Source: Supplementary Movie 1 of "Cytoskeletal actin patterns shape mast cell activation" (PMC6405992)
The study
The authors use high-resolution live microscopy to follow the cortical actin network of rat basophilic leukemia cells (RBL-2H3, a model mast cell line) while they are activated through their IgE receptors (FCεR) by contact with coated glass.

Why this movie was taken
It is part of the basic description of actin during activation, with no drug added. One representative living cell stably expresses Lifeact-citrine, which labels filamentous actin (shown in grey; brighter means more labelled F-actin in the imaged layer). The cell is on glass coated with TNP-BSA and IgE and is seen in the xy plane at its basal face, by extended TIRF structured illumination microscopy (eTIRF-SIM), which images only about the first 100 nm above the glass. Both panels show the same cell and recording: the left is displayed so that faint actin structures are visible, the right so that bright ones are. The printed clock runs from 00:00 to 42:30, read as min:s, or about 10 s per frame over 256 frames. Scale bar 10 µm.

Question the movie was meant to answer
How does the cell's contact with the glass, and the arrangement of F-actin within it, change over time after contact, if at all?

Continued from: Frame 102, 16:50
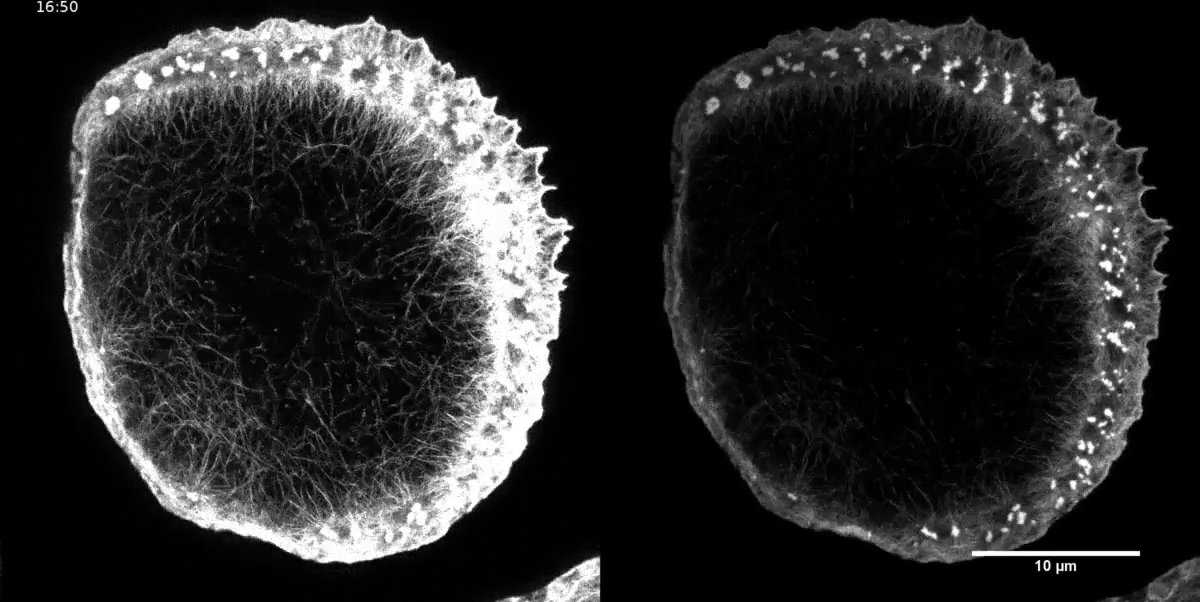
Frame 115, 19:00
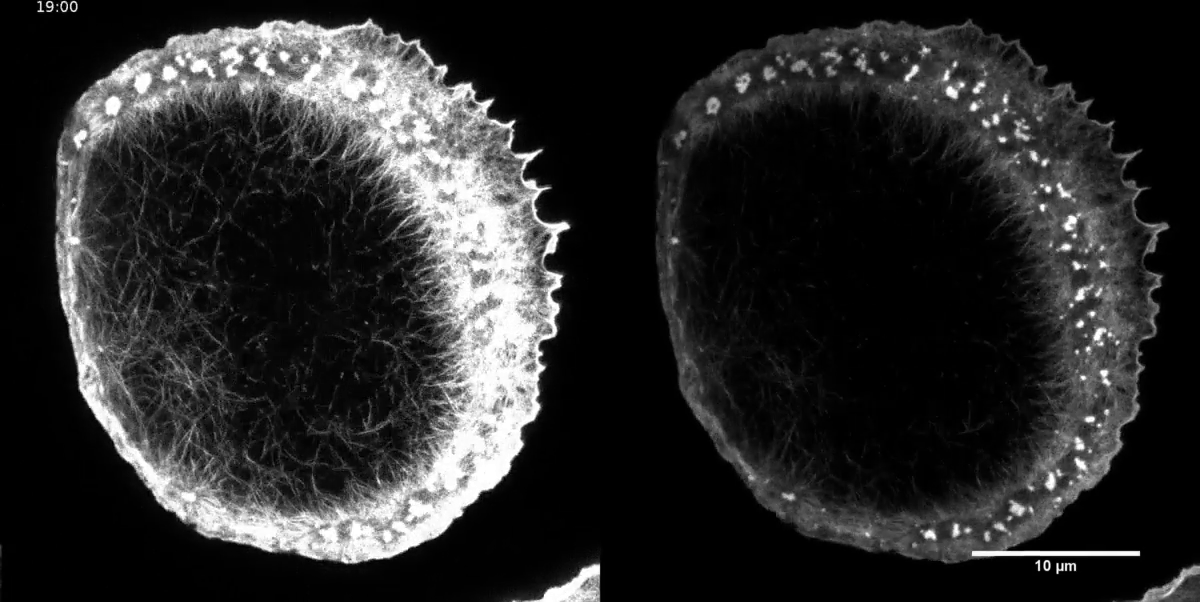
The mast cell's actin ring is now moving back inward along its retracting flank, ending the clearing's long plateau. The dense inner border advances about 1.5–2 µm into the clearing, which narrows from about 22 to 20 µm across its short axis. Long filaments extend ahead of it by 17:10–17:30, and dense mesh then occupies much of that zone. Cortex beside the margin dims, so the band is relocating. Individual puncta do not travel with it: those that can be followed for about a minute or more drift less than 0.1 µm/min while the border moves about 0.8 µm/min. New puncta instead appear nearer the clearing and outer ones fade. This favours a reversed assembly wave over myosin-driven retrograde flow, unless the puncta are anchored to the glass.

At the edge, the pointed tips stay nearly fixed while the arcs between them deepen, strengthening the case for adhesion-anchored tension. The opposite margin advances about 0.5 µm and gains puncta, so the contact is shifting slightly rather than collapsing. The large upper-left puncta stay in place, and one is a ring about 0.7 µm wide, resembling the Arp2/3-dependent vortices of about 0.5 µm described in HeLa cells [PMC5316839]. The centre remains sparse and fluctuating.

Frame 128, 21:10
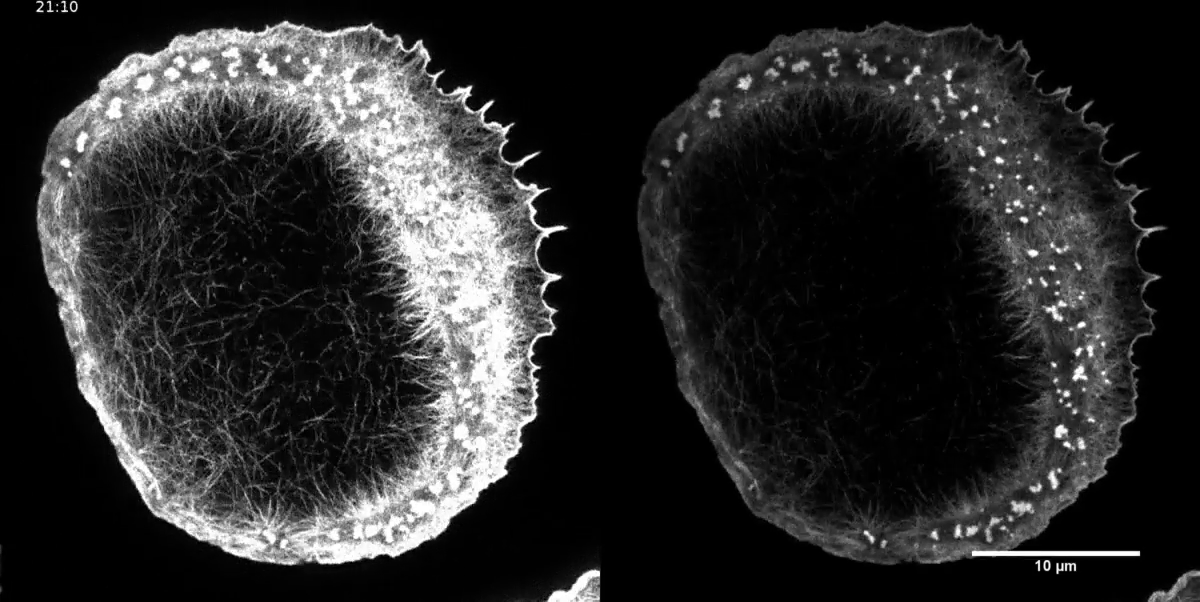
The mast cell's returning actin band keeps moving into the clearing while the opposite margin protrudes, so the contact is becoming polarised. Along the retracting flank the dense border advances about 2 µm, though only about 1 µm or less lower down, and the clearing narrows to about 18–19 µm across its short axis. The flank's puncta become smaller and more dispersed and their population shifts inward, leaving a dimmer zone of radial filaments behind. Trackable individual puncta stay in place, however, so the shift comes from new puncta forming ahead and old ones disappearing. The margin's arcs retreat only about 0.5 µm, so edge retraction cannot carry the band either; a returning assembly wave is the best reading.

The margin's anchored tips stay put and now stand out as spikes about 1–1.5 µm long, resembling retraction fibres. Opposite, the rim widens and advances about 1 µm, probably through renewed Arp2/3-driven protrusion, keeping the footprint near 32 µm. The large upper-left puncta hardly move as this edge advances, consistent with attachment to the glass or assembly at fixed sites, and the ring-shaped one keeps its hole until about 20:50. Longer filaments reach the centre by 20:50, but the mesh is not rebuilt.

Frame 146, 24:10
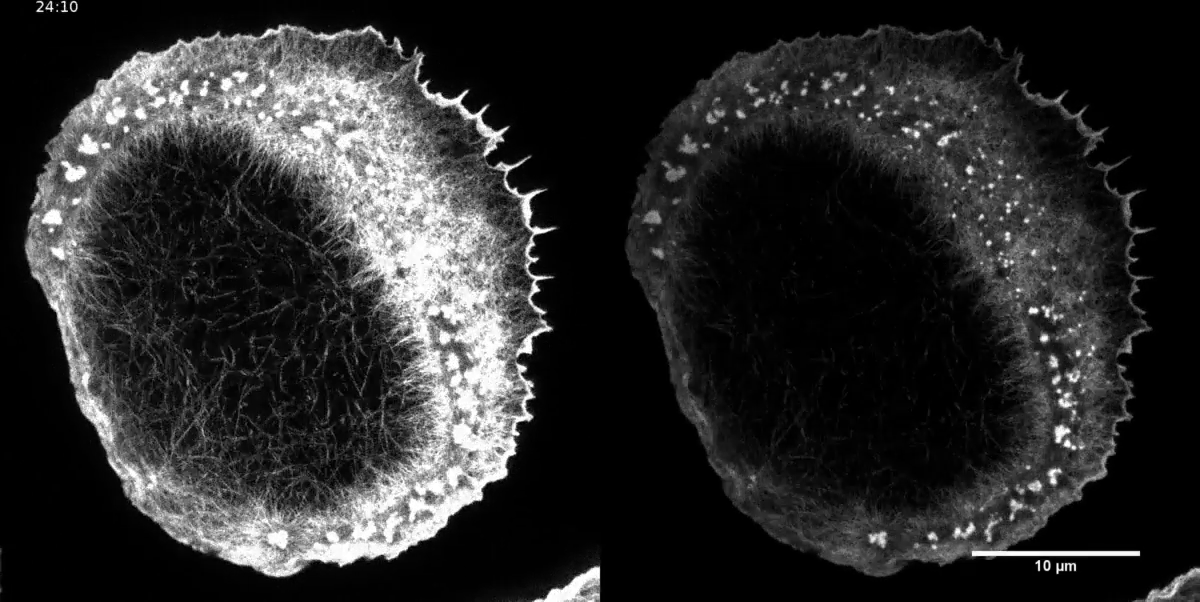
The mast cell's returning actin band is now sweeping mainly through its upper shoulder, and the contact polarises further. There the inner border advances about 2–3 µm and the band broadens, while its lower part gains only about 0.5–1 µm. The clearing narrows to about 17 by 24 µm. Shoulder puncta become small and dispersed, whereas those lower down stay large and clumped. Because the spiked margin draws in only about 0.5 µm, the dim radial zone behind the band widens.

On the opposite margin, the left bulge protrudes about 0.5–1 µm and gains new puncta beside the large ones, which stay near their positions; one appears by 22:40 and another by 23:40. Puncta forming in freshly advanced rim favour local assembly over transport by flow. The moving shoulder agrees: its trackable puncta show no net inward drift while the border passes.

Fringe filaments repeatedly reach into the clearing ahead of the border, consistent with elongation preceding mesh formation. A denser mesh in the lower-left clearing around 22:10–22:40 later thins, so the interior still turns over without lasting recovery.

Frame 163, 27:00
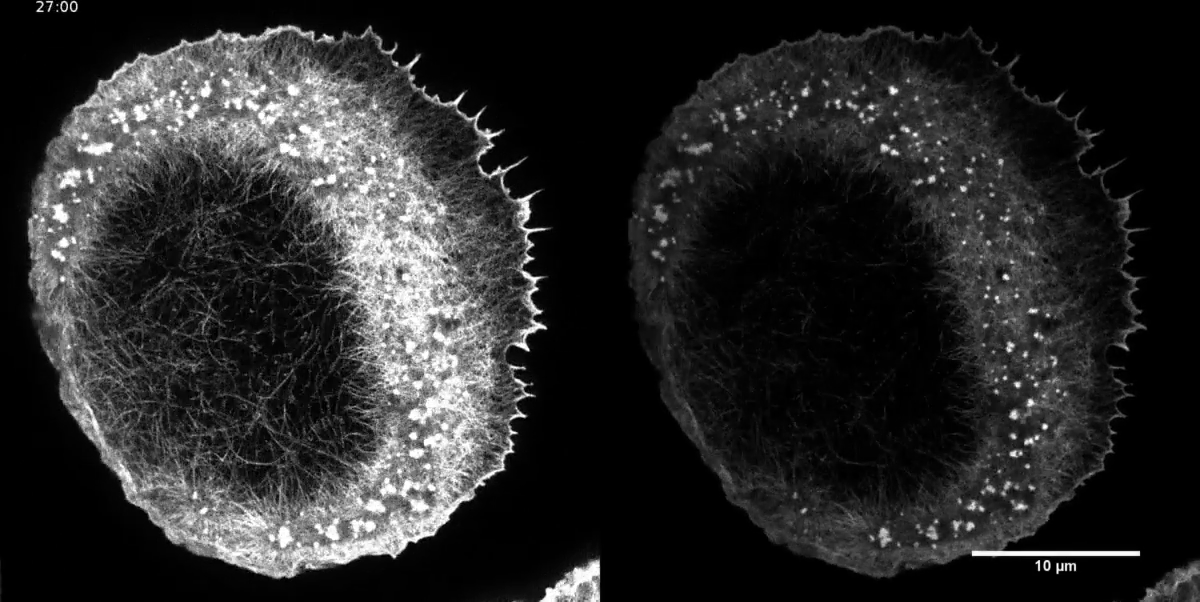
The mast cell's returning actin band now spreads around the ring, with the once-lagging lower flank taking the lead. After holding until about 25:10, the inner border there moves roughly 2.5–3 µm into the clearing by 27:00, while the upper shoulder gains only about 1–1.5 µm and the upper arc begins thickening inward. The clearing becomes narrower and more central.

The lower flank's large clumps break into smaller puncta as mesh arrives, repeating the earlier shoulder sequence. Two actin-poor gaps within the band stay nearly fixed while the border moves several µm past them, although the larger one partly fills. Puncta that can be followed are equally stationary, so the gaps need not be obstacles: both point to local reassembly, as in a returning wave, rather than bulk myosin-driven flow.

Dim radial cortex extends down behind the band, and the spiked margin withdraws by less than about 0.5 µm. Opposite, the left bulge stalls and its large puncta shrink or fragment, while the rim below gains about 0.5 µm. The central filaments keep changing without forming dense mesh.

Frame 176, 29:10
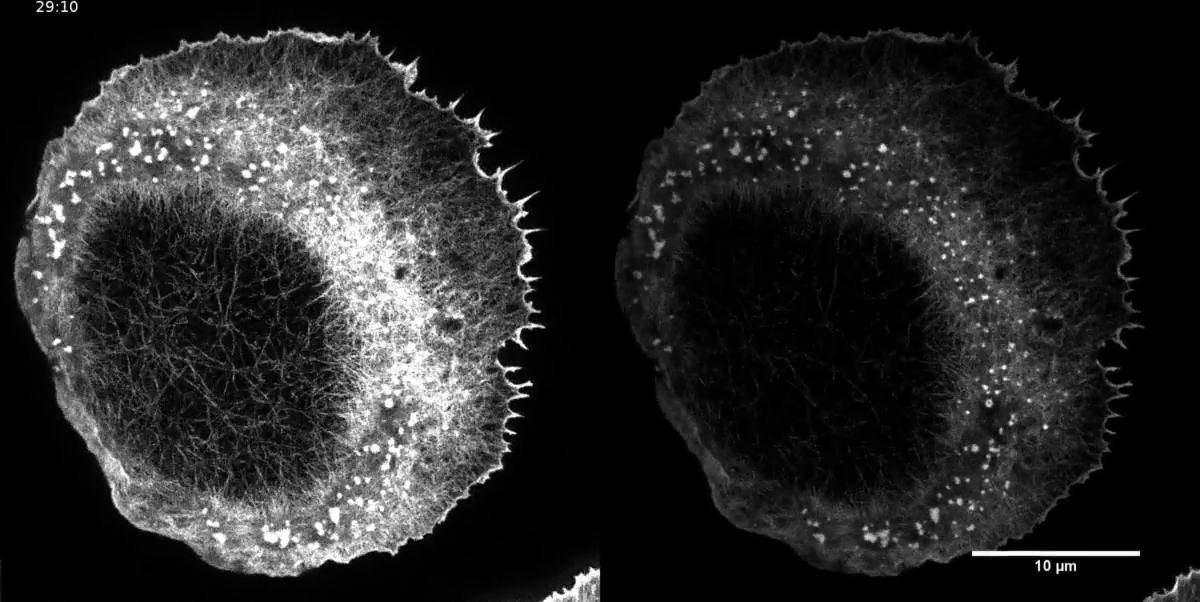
The mast cell's returning actin band now moves mainly through the upper arc and shoulder, so the ring closes while shifting toward the protruding side. There the inner border advances about 2–3 µm into the clearing and puncta appear with it, against about 1.5–2 µm along the lower flank. The dim radial cortex left behind now extends beneath the upper margin as well, while the spikes barely retract. The clearing becomes rounder, about 15 by 19 µm.

Both actin-poor gaps stay fixed as the band's dense rear draws away from the larger one, which reopens. Trackable puncta stay where they are as the border passes, so assembly ahead and loss behind, as in a wave, explain this better than flow around obstacles.

Opposite, the left margin resumes protruding after about 28:30, gaining roughly 1 µm, so its stall was temporary. The clearing's left border moves outward similarly. Central filaments shift from short fragments to long crossing ones without forming dense mesh.

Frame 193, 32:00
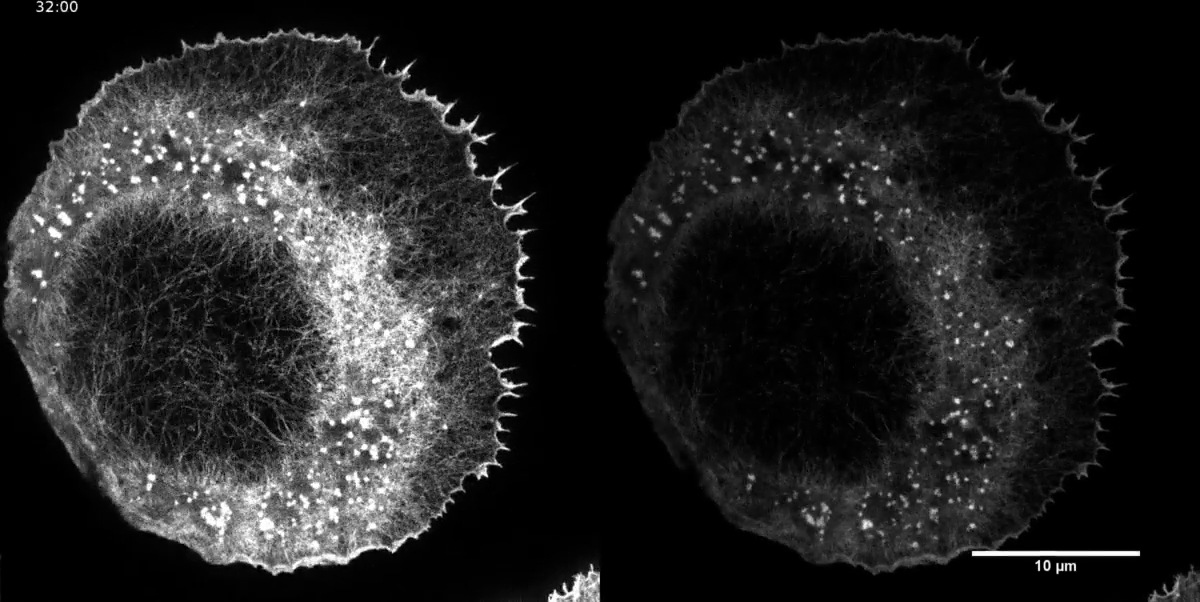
The mast cell's returning actin band now tightens around the ring, and its trailing cortex empties abruptly. The inner border advances about 2 µm along the lower flank, mostly after 30:40, and about 1–1.5 µm along the upper and lower arcs, so the clearing shrinks to about 14 by 16 µm. Behind it the dense rear recedes 2–3 µm and becomes sharp at the shoulder by 31:30, leaving both fixed gaps in dim, sparse cortex.

On the lower flank, a punctum beside a third actin-poor hole stays put until about 31:30 while the border passes it, after which the hole fills and small puncta multiply there. Local assembly with loss behind fits this best; trackable puncta around the ring likewise show no net drift, although glass-anchored ones could still resist myosin-driven flow.

Spiked arcs spread along the upper margin, suggesting that anchored tension is extending. Opposite, the protruding side advances by at least 1 µm, so far that its leftmost edge reaches the limit of the imaged field, and the clearing's border there moves outward by about 0.5–1 µm. The contact is thus travelling toward that side. Central filaments still turn over without forming dense mesh.

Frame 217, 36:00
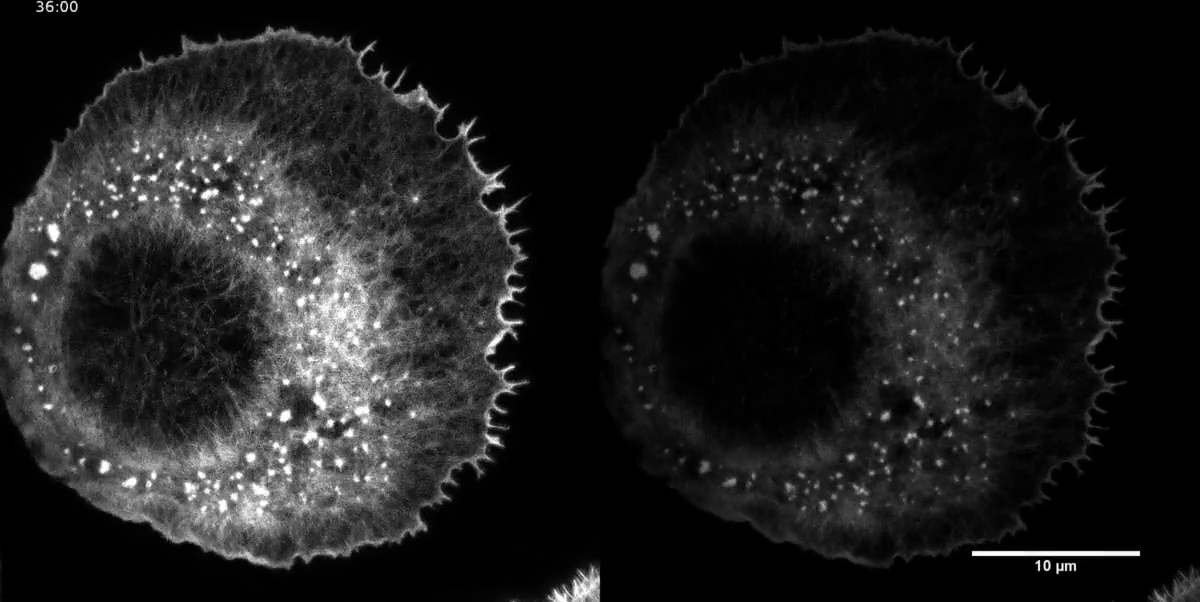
The mast cell's returning actin band keeps closing the ring, mostly before 34:40. The inner border moves about 2.5–3.5 µm inward along the right and lower flanks and about 1 µm from above, leaving a rounder clearing of about 12 by 13 µm. The dense zone also leaves the lower margin, where a dim strip of radial filaments opens, so loss behind the band now extends around more of the cell. The sharp rear at the shoulder becomes a gradual slope of radial mesh while the cortex behind it keeps dimming, which suggests slower disassembly rather than regrowth. Basal Lifeact signal as a whole falls by about a quarter; bleaching may contribute.

On the lower flank, an actin-poor gap edged by puncta opens by 32:40 and stays nearly fixed as the border moves on, again favouring local reassembly over bulk flow.

Opposite, the lower-left edge protrudes about 1 µm, and the large left puncta hold position and round up. Arcs between anchored tips deepen, consistent with tension, while the footprint stays near 32 µm, with its leftmost edge now out of view. Central filaments become shorter and fainter by 36:00, though slightly softer focus may exaggerate this.

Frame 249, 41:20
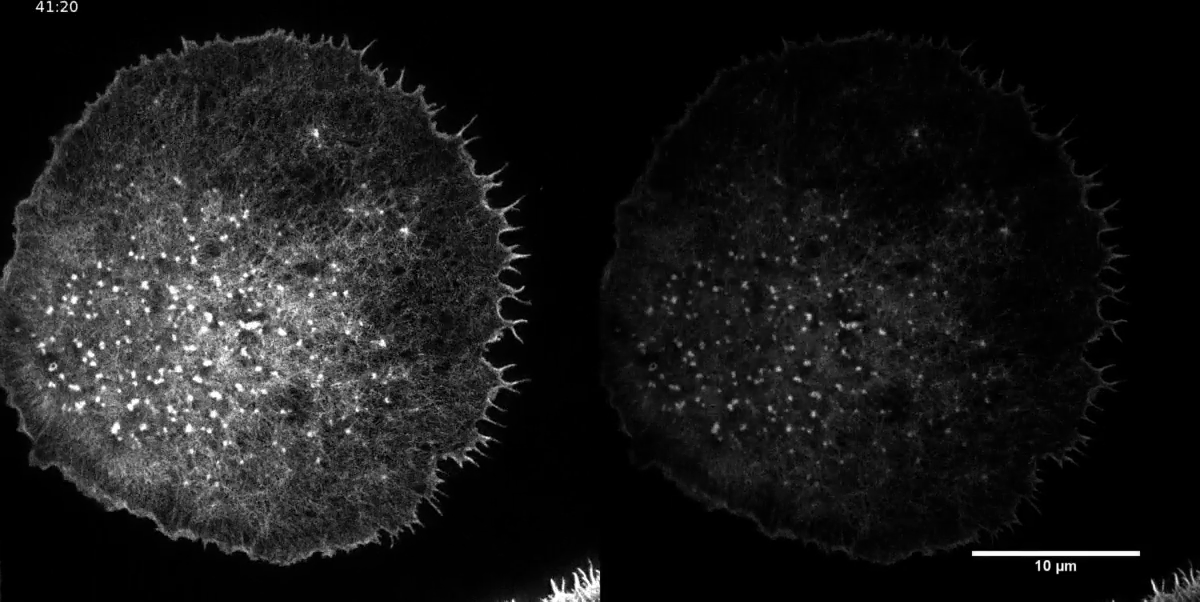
The mast cell has closed its clearing and rebuilt mesh across the whole basal cortex. Closure accelerates: the opening shrinks from about 12 to 10 µm by 38:40 and to about 5–6 µm by 40:30, then fills within the last 50 s, well to the protruding side of the cell's centre. Puncta gather around the shrinking hole, then appear smaller and scattered through the former clearing without piling up at its centre. Trackable puncta show no net drift during closure. Together these favour local assembly, as in a converging wave, over bulk inward flow.

Behind the band, the once radial cortex looks finer and more criss-crossed, so filaments are rearranging there, but its Lifeact signal does not recover. The strong zoning fades mainly because the band itself dims as it spreads, and bleaching may add to this.

The large left puncta also give way to small ones. One ring-shaped punctum about 0.7 µm wide, already present before this interval, keeps its place to 41:20, resembling an actin vortex more than a passing endocytic patch. The visible footprint stays near 32 µm, with the leftmost edge out of view; spikes remain, some almost 2 µm long, while the deepest upper arcs shallow, probably through local tension release. Long central filaments were clear again by 36:50, so their fading at 36:00 was largely focus.

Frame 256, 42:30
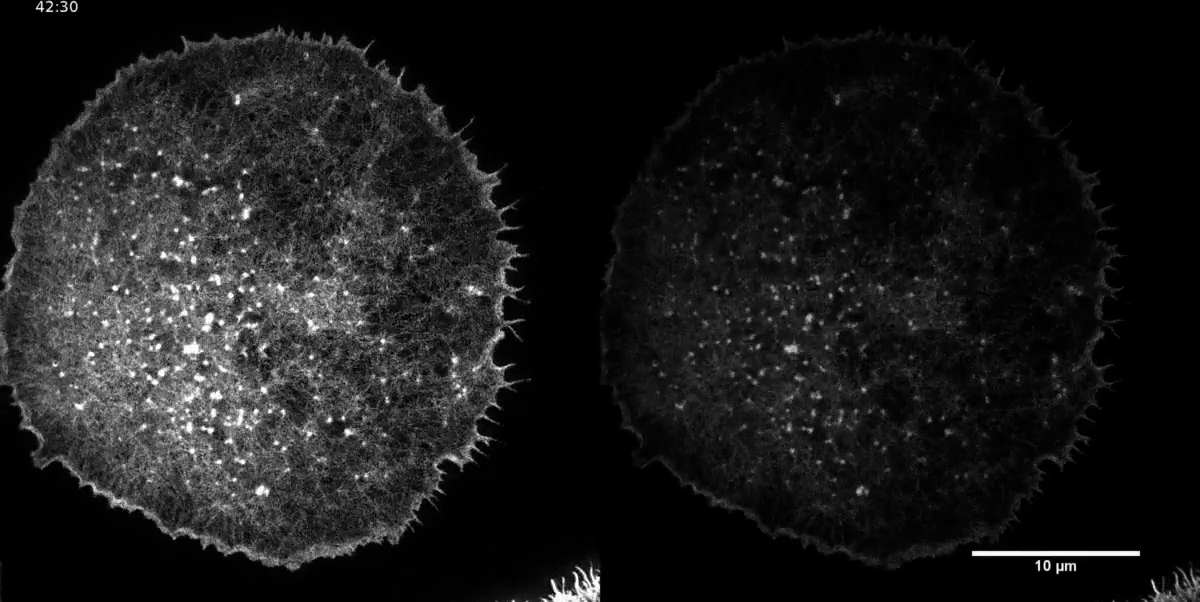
The mast cell is settling into a more even basal cortex after its clearing closed, though the mesh is still being remodelled. The densest mesh now lies left of centre, over the site that closed last, where Lifeact signal keeps rising until about 42:00. Near the middle of the contact, several µm from that site, a small actin-poor slit among puncta gives way to wider patches by about 41:40, and by 42:30 much of the cortex just right of centre is about a fifth dimmer. Because fine filaments still fill the dimmer zone, this looks like continued loss behind the converged band, not a second clearing.

Puncta thin out near the left margin but appear in the upper-left cortex and near the lower-right edge, where assembly had been weak; the long-dim cortex there brightens slightly. Such scattered appearance favours local assembly over inward flow. One large central punctum persists from about 41:40.

The visible footprint remains near 32 µm and the spikes stay anchored, though the lower-left edge draws in slightly, by up to about 0.5 µm. Overall, early spreading gave a contact of stable size that slowly shifted toward its protruding side, and within it F-actin cleared into a ring and then rebuilt; whether it would cycle again is unknown.

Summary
The mast cell meets immobilised antigen through IgE-loaded FcεRI. In mast cells generally, this receptor signals to actin regulators and secretion. The cell first spreads, its contact widening from about 21 to 28 µm by 01:10 behind a probably Arp2/3-built lamellipodium, reaching 30 µm by 03:10 and creeping to about 32 µm by 13:00. The cortex inside then reorganises. From about 02:50 one sector loses its dense mesh, and a clearing front crosses the contact, leaving a lopsided ring by 05:30. The clearing is largest, about 24 by 27 µm, from about 10:40 to 14:00, while sparse filaments keep turning over inside it and the ring around it brightens. The actin band then returns inward, first from the spiked flank, with dimmer cortex behind it and protrusion opposite. The clearing shrinks to about 17 by 24 µm by 24:10 and 12–13 µm by 36:00, and closes by 41:20. Fine mesh with scattered puncta then covers the base, though unevenly at 42:30. Trackable puncta drift no more than about 0.1 µm/min while the moving border covers about 0.5–5 µm/min, so local assembly and loss, as in a wave, probably drives the band. Myosin probably tensions the spiked margin, but nothing here reports it.

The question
Both contact and F-actin arrangement change, on different timescales. Contact grows for about three minutes and then nearly keeps its size, but not its place: the spiked side withdraws by roughly 4–5 µm and the opposite side advances by at least as much, so its centre shifts about 5 µm. F-actin passes from mesh with dense clusters (00:00), through asymmetric clearing (03:10–05:30) and a peripheral ring (08:50–14:00), to an inward-moving band (from about 14:00 at one shoulder, broadly by 19:00, until 36:00) and renewed mesh (41:20–42:30). Basal Lifeact signal rises by about half from 06:20 to 18:00 and then falls by more than half by 40:00; bleaching and small focus changes may explain part of this. The movie answers the question clearly for this cell. It answers only partly for mast cells in general: it shows one cell, already attached at 00:00 and partly out of the field after about 29:20, without an antigen-free control. Mechanism, deeper cortex and granule release are not shown.

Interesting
1. The F-actin band reverses, sweeping outward and later inward while gaps and individual puncta stay put. This suggests an excitable assembly wave, as in RBL cells whose Arp2/3 puncta assemble in turn without moving [PMC11378572]; fairly sure. Puncta could be anchored in a flowing mesh, so photobleached marks or single-molecule actin tracking would still be needed, and myosin II or Arp2/3 inhibition would test each driver.

2. The cleared cortex keeps a changing network of long, often curved filaments for over 30 minutes without becoming dense. It may be formin-built cortex thin enough for granules to pass. In the study's annexin V recording of another cell, label builds up in actin-poor cortex and little elsewhere, which fits secretion there but does not show it in this cell. I am sure of the turnover, but not of its builders or function. Formin inhibition with a granule-fusion reporter would test both.

3. Puncta differ by region: large and occasionally ring-shaped near the protruding margin, small and dispersed where dense mesh advances. They are probably Arp2/3-nucleated vortices and asters: in the study's two-colour recordings such puncta are strongly enriched in the Arp2/3 subunit p16 and only weakly in myosin II, which builds up as they fade, and comparable HeLa patterns depend on Arp2/3, not myosin, and do not resemble podosomes [PMC5316839]. I am fairly sure of this, but not of what sets their size. Imaging p16 with FcεRI through the whole cycle would help.

